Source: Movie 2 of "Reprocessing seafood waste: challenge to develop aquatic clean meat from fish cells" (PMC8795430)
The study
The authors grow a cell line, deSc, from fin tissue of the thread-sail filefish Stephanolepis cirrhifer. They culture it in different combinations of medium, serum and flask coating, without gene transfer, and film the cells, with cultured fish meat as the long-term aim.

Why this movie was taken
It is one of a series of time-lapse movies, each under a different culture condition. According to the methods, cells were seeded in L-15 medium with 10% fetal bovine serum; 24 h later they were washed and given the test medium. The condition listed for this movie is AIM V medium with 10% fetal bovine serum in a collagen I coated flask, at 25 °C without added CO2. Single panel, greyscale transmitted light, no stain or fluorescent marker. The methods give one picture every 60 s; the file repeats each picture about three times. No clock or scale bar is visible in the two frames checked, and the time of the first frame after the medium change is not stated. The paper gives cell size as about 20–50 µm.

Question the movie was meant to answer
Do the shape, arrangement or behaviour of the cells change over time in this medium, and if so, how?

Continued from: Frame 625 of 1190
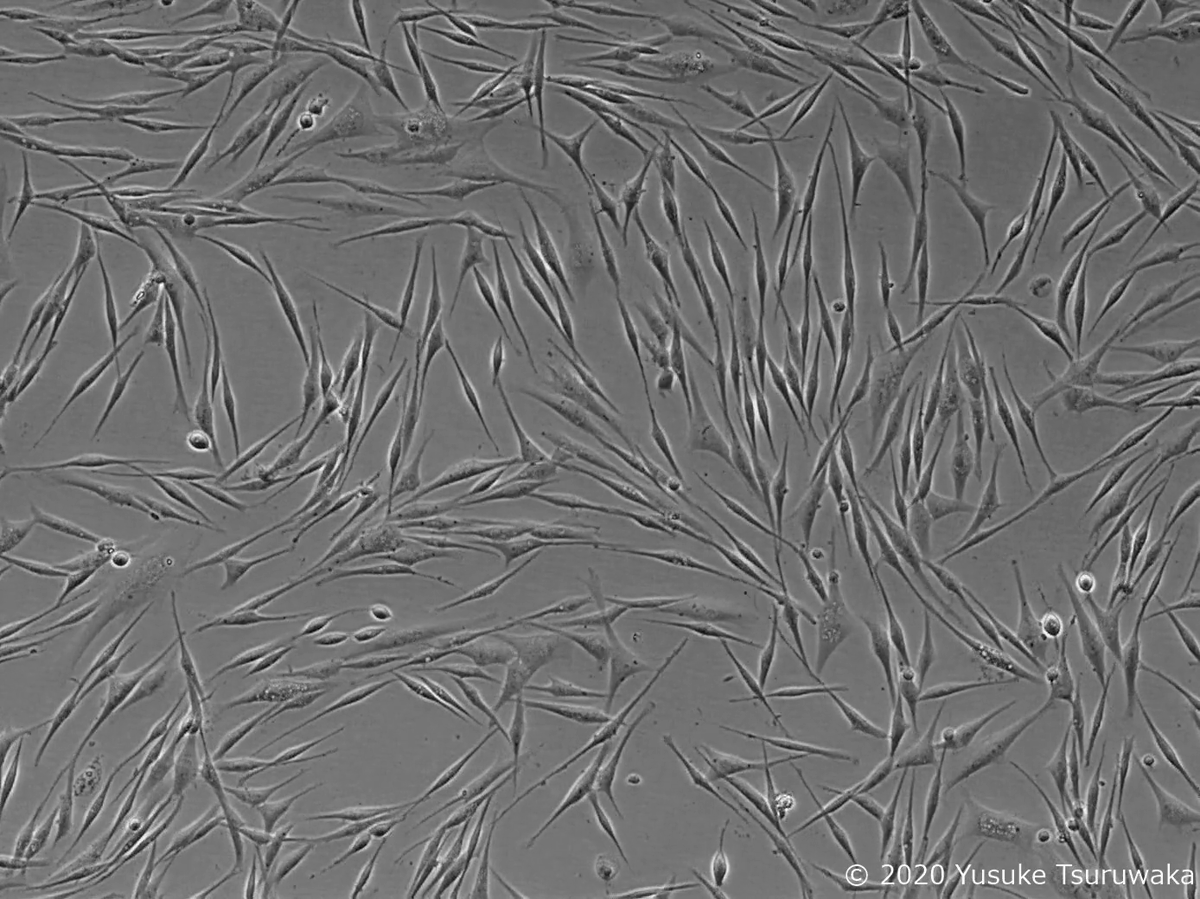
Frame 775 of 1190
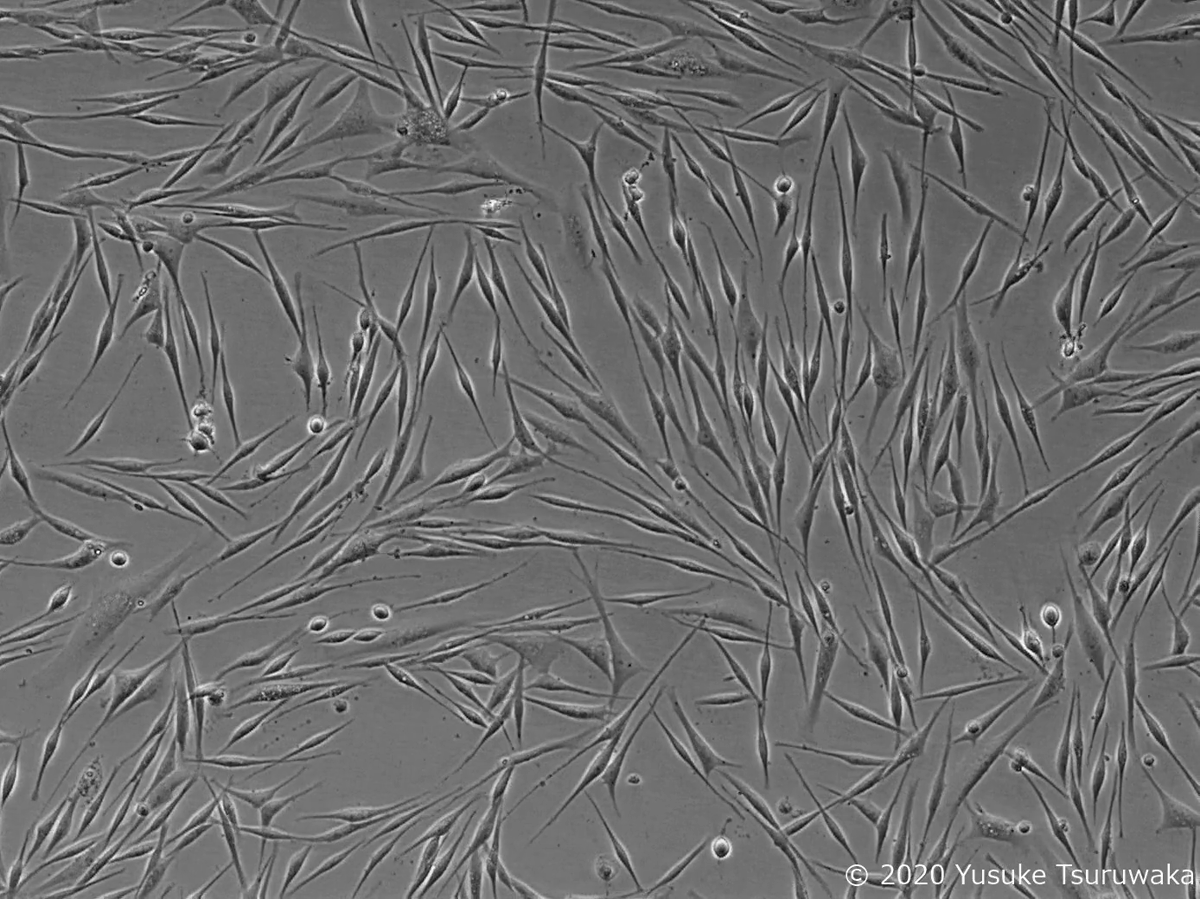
The deSc culture is now both dividing and losing cells. Among the granular cells right of the central fan, one rounded, cleaved along its stream and re-spread as two slender spindles. Another at the top of the fan did the same, and a fresh touching pair there is probably dividing.

The cluster of blebs low in the culture collapsed to a small dark body, which supports apoptosis. Two further cells, one below the broad upper-left cell and one beside the right-hand spindles, became irregular, refractile blebs shedding fragments. Caspases probably weaken their cortex and adhesions while myosin drives the blebbing, although necrosis is not excluded.

Of the two undivided round cells at right, one drew out into a teardrop, then lost its refractility without cleaving and is now a granular ghost, so it is probably dying; the other is still round, far longer than its dividing neighbours. Beside and below it, a previously flat cell has begun to round irregularly and bleb. The long-rounded cell at left remains single: the lobes now touching it are the daughters of a neighbouring spindle that rounded and cleaved next to it. Streams and gaps persist, so these scattered losses have not disrupted alignment.

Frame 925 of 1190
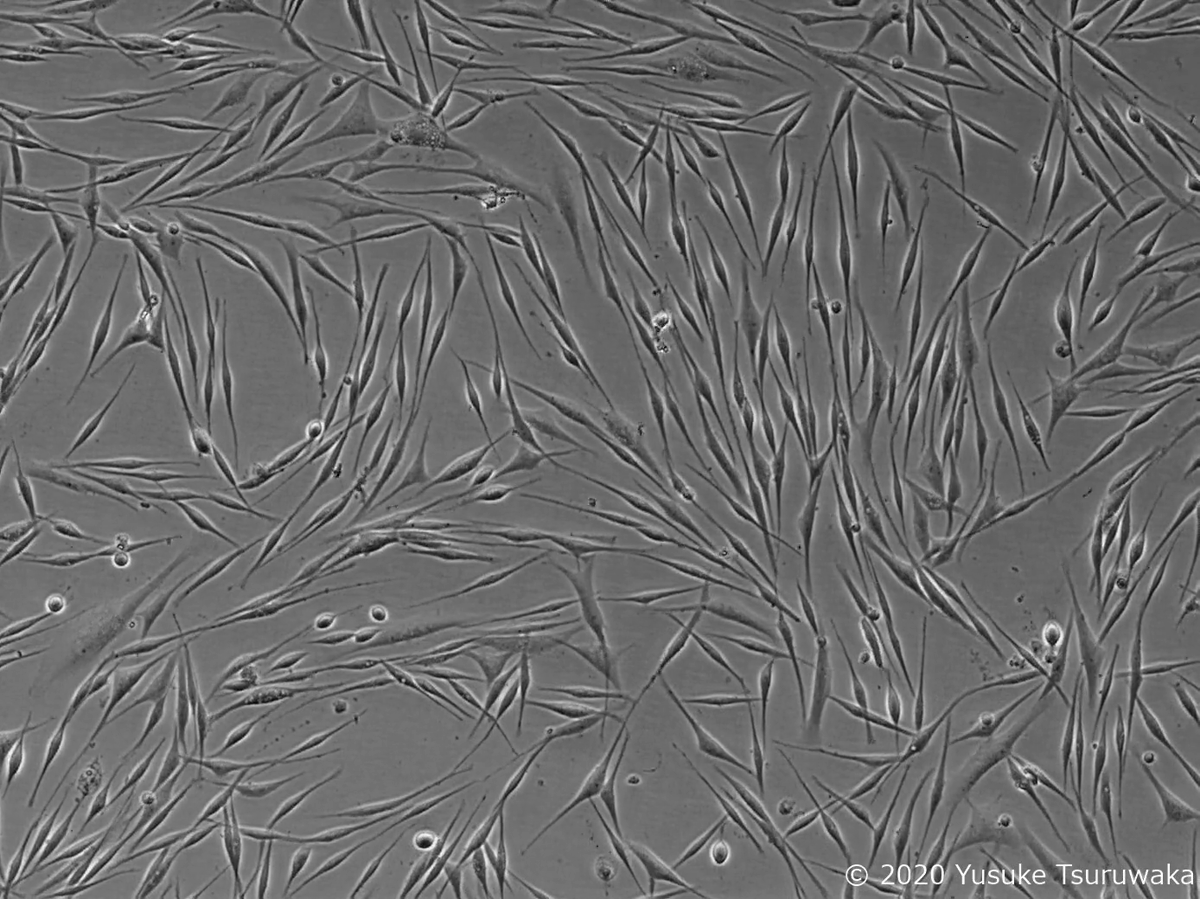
Division has become sparse in the deSc culture, and death is easier to confirm as several uncertain cells finish. A spindle at the right of the central fan broke into refractile blebs and within about 40 minutes shrank to a small dark body; the blebbing cell beside the right-hand spindles condensed similarly. This sequence favours apoptosis: blebbing driven by myosin, then shrinkage, probably through ion and water loss. Next to the persistently round cell at lower right, the flat cell that had begun to bleb scattered fragments and condensed, while the earlier dimmed cell faded among the spindles without blebbing. At left, the daughters of the dividing neighbour re-spread as spindles; the long-rounded cell beside them stayed single and became teardrop-shaped, neither dividing nor breaking up.

Near the top right, by contrast, one cell cleaved along its stream and soon flattened. Low in the culture another has just rounded, probably for mitosis, while a lobed cell in the fan could be blebbing. Surviving spindles slide around the remains and keep their streams. Nutrient or pH stress might contribute to these deaths, but this movie cannot show that.

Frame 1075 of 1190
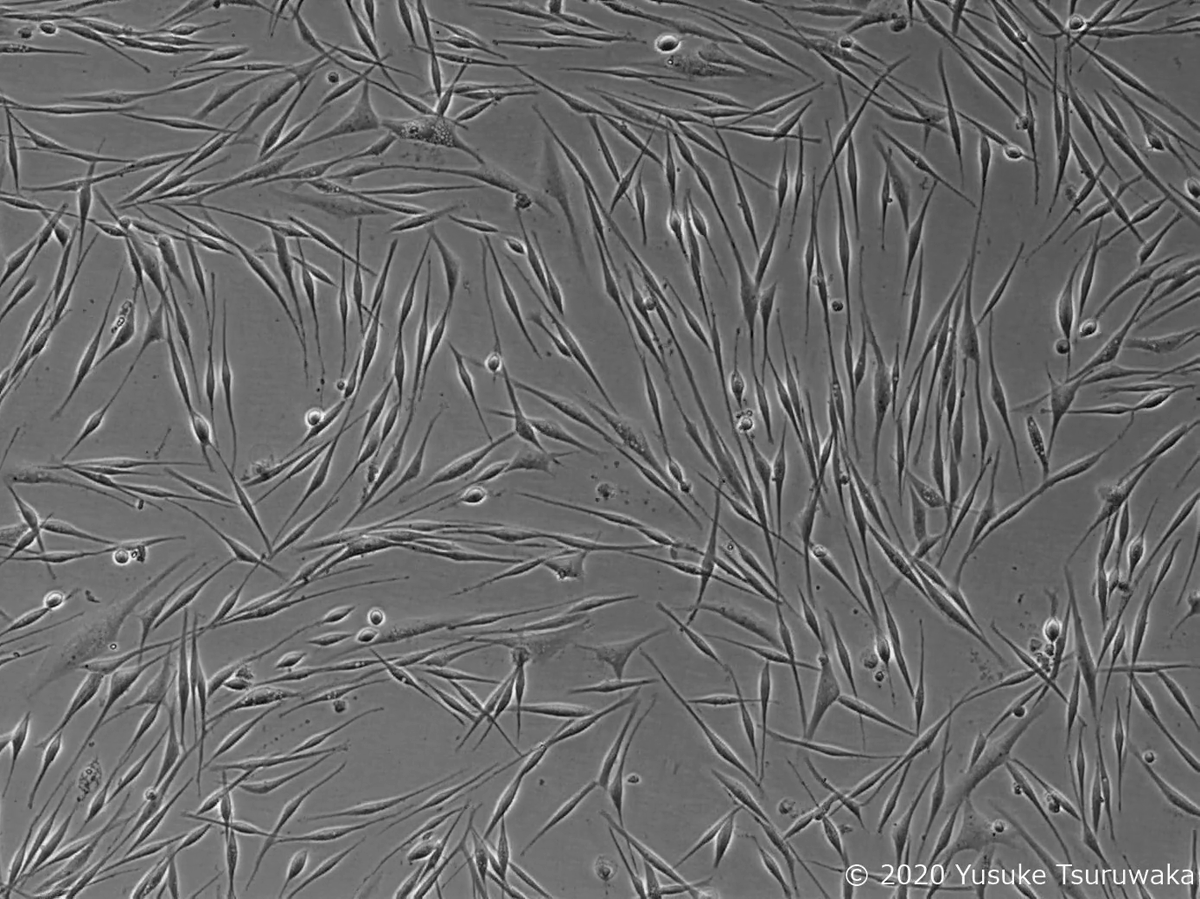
In the deSc culture division is now rare while scattered death continues. Two clear cleavages occurred, one in the lower central fan and one low in the culture beside open collagen; each cell's daughters re-spread within about 40 minutes of rounding. Of the two cells that stayed round low in the culture, the one farther right sank back into a single spindle without ever cleaving, so prolonged rounding can reverse. The other lost its refractility and became a flattened dark lens beside fragments, with no daughters visible, so its fate is unresolved.

Other cells died. The blebbing cell below the broad upper-left cell shrank to a dark body, and a cell beside the lower fan blebbed for roughly 50 minutes, then condensed among fragments. The lobed cell in the fan shed beads and shrank to a small round body, so death is likelier than division there. These sequences again suggest apoptosis, though necrosis cannot be excluded.

One spindle crawled steadily across the stream at the fan's lower left edge, roughly at an angle to its neighbours. Contact thus biases direction without forbidding crossing, presumably because its protrusions still find collagen or pass over cells. The streams and gaps persist.

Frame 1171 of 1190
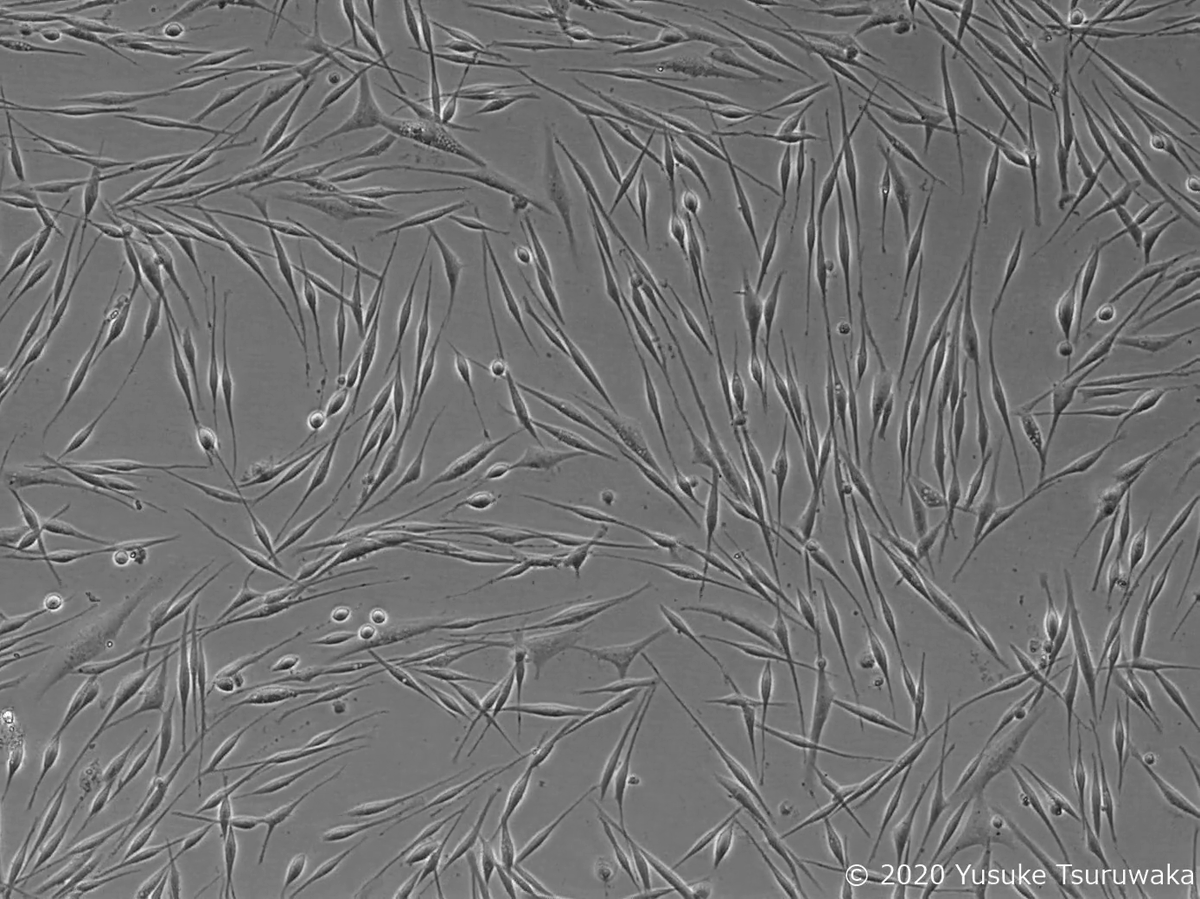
The deSc cells still crawl, round up and die side by side, with only an occasional division. At the upper edge of the right-hand gap, a spindle let go of its neighbour and shortened until nearly round, then drew out again and touched the next spindle, all within about an hour. Its rear adhesions probably released under myosin tension before actin protrusions rebuilt the polarity.

At the top of the culture, a round cell cleaved into two lobes; one flattened quickly and the other more slowly, as daughters would. A spindle in the right-hand stream rounded but re-elongated without visible cleavage, so rounding alone is not proof of division. Another, beside the long-lived round pair at lower left, rounded and has stayed so.

A granular cell at the right margin of the right-hand gap erupted into refractile blebs and settled within about 40 minutes as a granular remnant with a dark core, fitting apoptosis; another cell began blebbing at the left edge and is still doing so. The streams and gaps persist.

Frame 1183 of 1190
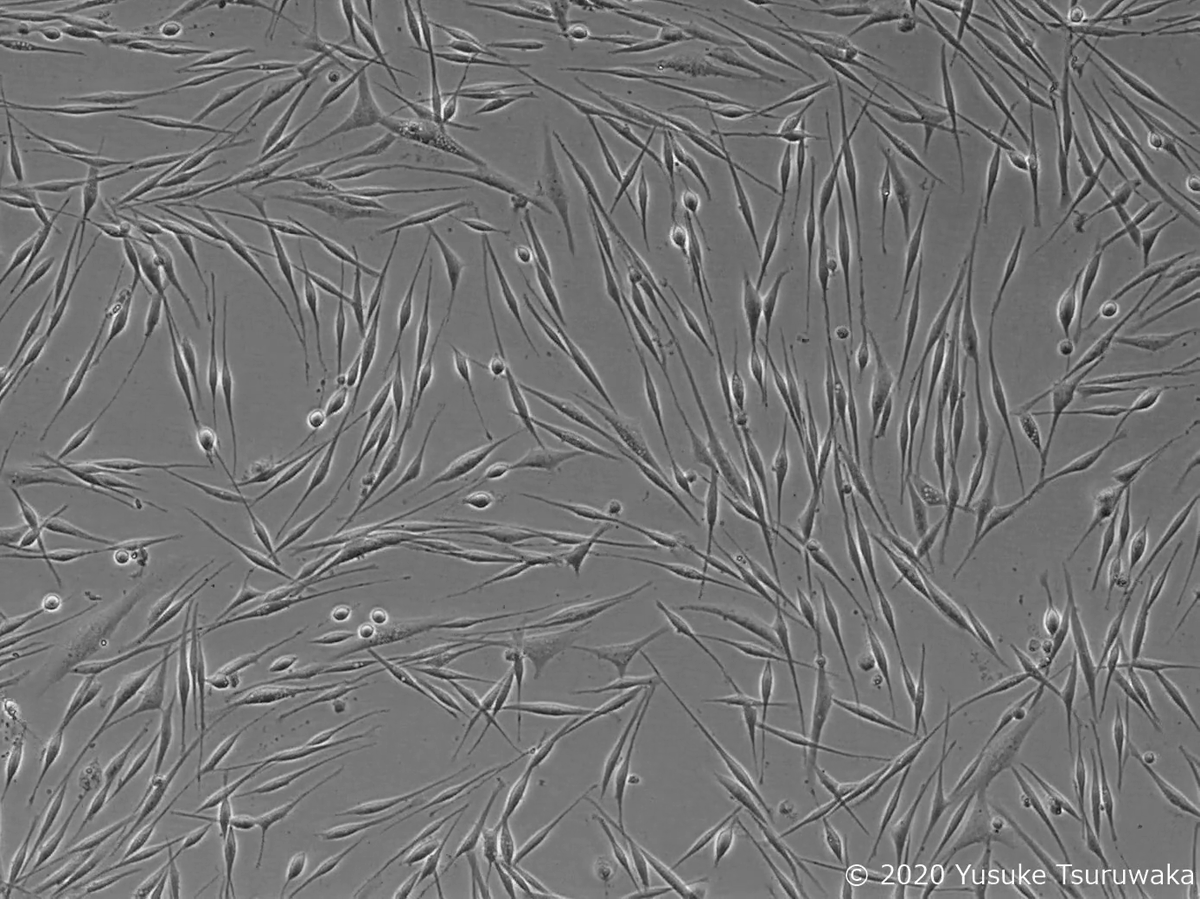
The deSc culture changed little over this short step, about twelve pictures, and the streams and gaps kept their form. Polarised spindles made only small shifts, which fits slow crawling in which adhesions must be built and released along the whole cell.

The three round cells clustered at lower left neither cleaved nor re-spread, so they still could be held in mitosis, loosely attached or dying. The lobed cell below them kept its brightness and shows no daughters. At the top of the central fan, a thickened spindle beside a bright round cell became rounder and more refractile, perhaps entering mitosis.

The blebbing cell at the left edge kept changing its outline and slid partly out of view before returning. This fits continuing bleb turnover in a dying, weakly attached cell, but the edge hides part of it, so neither its size nor its end can be judged.

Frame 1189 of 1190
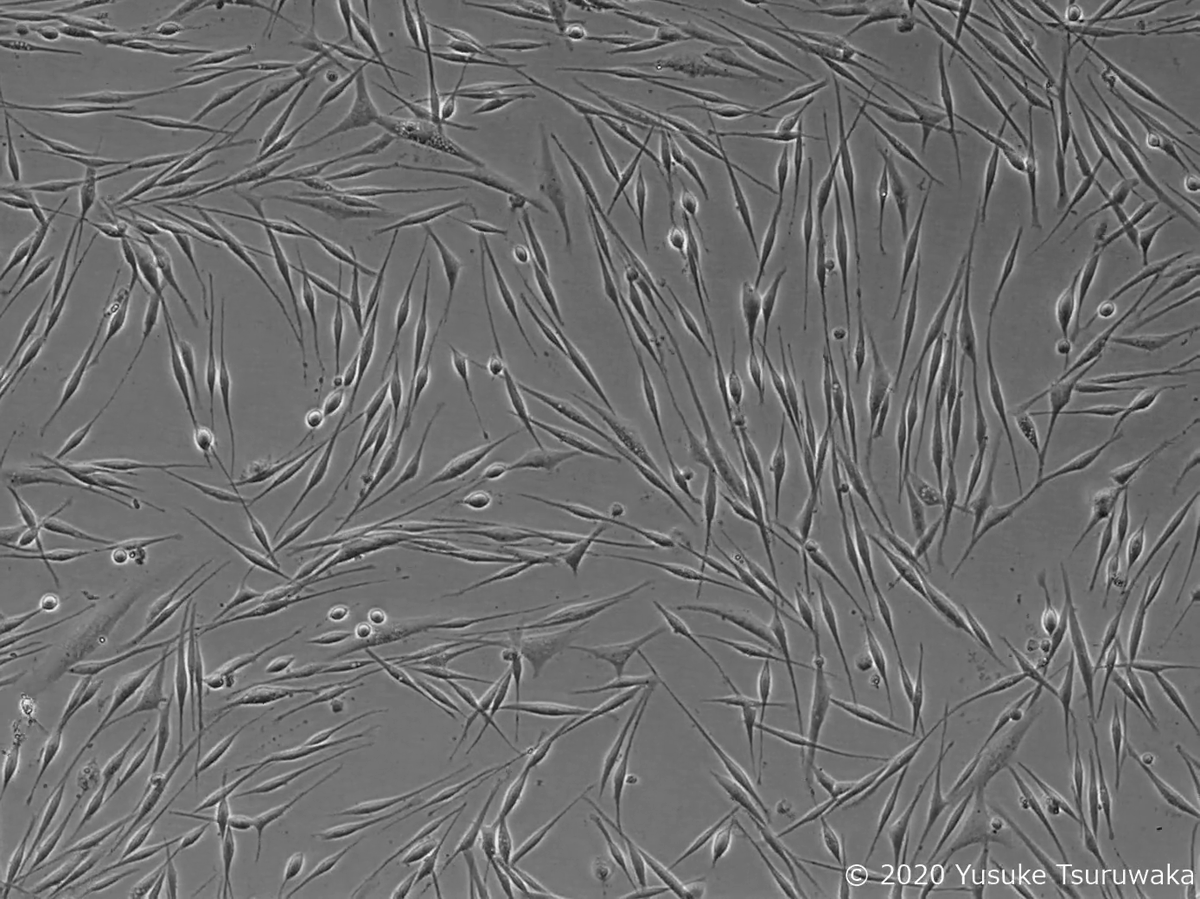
The deSc cell blebbing at the left edge is still dynamic, while its spread neighbours hardly move. Over about six pictures its refractile body changed outline repeatedly and shifted inward by about its own width, leaving fragments beside it. Blebs typically inflate where membrane separates from the actomyosin cortex, and retract as that cortex rebuilds, which could explain such quick reshaping. The shift probably reflects weak attachment, with tethers or fluid moving the body, rather than directed crawling. Apoptosis remains likely, but its end is not seen.

The three round cells at lower left neither divided nor re-spread, and the lobed cell below them shows no clear daughters. At the top of the fan, the newly rounded cell and its round neighbour both stay undivided.

The movie closes with aligned, spindle-shaped cells and open collagen: AIM V with serum supported attachment and crawling throughout, but the frequent division of the opening hours has dwindled to rare events alongside scattered death.

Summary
The deSc cells behave as adherent, fibroblast-like cells that crawl, divide and align on collagen, probably by coupling integrin adhesion to actin protrusion and myosin contraction. Times are nominal: the pictures change at about one per file frame, so 60 s per picture makes the movie about 20 h. At that rate most mitoses took 10–20 minutes from rounding to cleavage and a similar time to re-spread.

At frame 1, spindles mixed with broad and stellate cells already formed loose streams. By frame 142 (2.4 h), daughters had re-spread, proving division. By frame 241 (4 h) many cells were slimmer, and by frame 625 (10.4 h) slender bipolar spindles dominated, with a few broad cells left. Division was frequent early and then declined: an approximate count gives about 55 cleavages in frames 1–300, 28 in 300–600, 10 in 600–900 and 4 afterwards. From about frame 600, blebbing cells shrank to dark remnants over 40 minutes or more, favouring apoptosis; about a dozen deaths were seen from then on, so late losses roughly matched divisions. At the end (19.8 h), the streams and open collagen remained, with several rounded cells unresolved.

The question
Yes. The cells changed shape from a mixture of broad, stellate and spindle forms to mainly slender, bipolar spindles (compare frames 1, 241 and 625). A local alignment score (0 to 1) rose from 0.48 at frame 1 to about 0.60 by frame 360 and 0.62 by frame 580, then stayed flat, so most alignment came while division was frequent. The culture did not become confluent (frames 1075 and 1189). Crawling continued, division became rare, and death became easier to recognise.

The authors title this movie differentiation to skeletal muscle-like cells. Elongation, alignment and fewer divisions fit that reading, but nothing here reports muscle genes, and no myotubes or twitching were noticed. Slimming and streaming are not specific to it: the study's proliferation movie shows cells spreading, elongating and aligning to a score of about 0.5. This movie has no matched control or replicate, and the start time after the medium change is unknown, so AIM V cannot be separated from serum, collagen, density or time.

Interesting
1. Several cells divided along their former axis or stream (frame 472), so inherited adhesion geometry may help preserve alignment, as reported in other animal cells [PMC4910015]. I am moderately sure of these examples but not of a general rule. Tracking could compare division angles with local alignment, with micropatterned collagen or disrupted retraction fibres testing the cause.

2. Cells slimmed even beside open collagen while division fell more than tenfold (frames 1 and 625 to 1189), so crowding alone is an incomplete explanation. In mouse C2C12 myoblasts, elongation and alignment precede fusion [PMC6820726], so cell-cycle exit toward a muscle-like state is possible; nutrient or pH stress, or an early burst after fresh medium, could also explain it. I am confident of both trends but unsure of their cause. EdU labelling with myogenin and myosin staining, in AIM V and L-15 at matched density, would separate these.

3. Some cells stayed round far longer than dividing neighbours. Two divided after 40–45 minutes (frames 245 and 455), others lost refractility without dividing (frames 449 and 740), one returned to a single spindle (frame 1040), and two near the left and right stayed undivided for about 10 h or more, to the end. This could reflect mitotic delay, weak adhesion or stress. Live DNA and caspase reporters could distinguish them, while controlling pH and CO2 would test buffering stress.

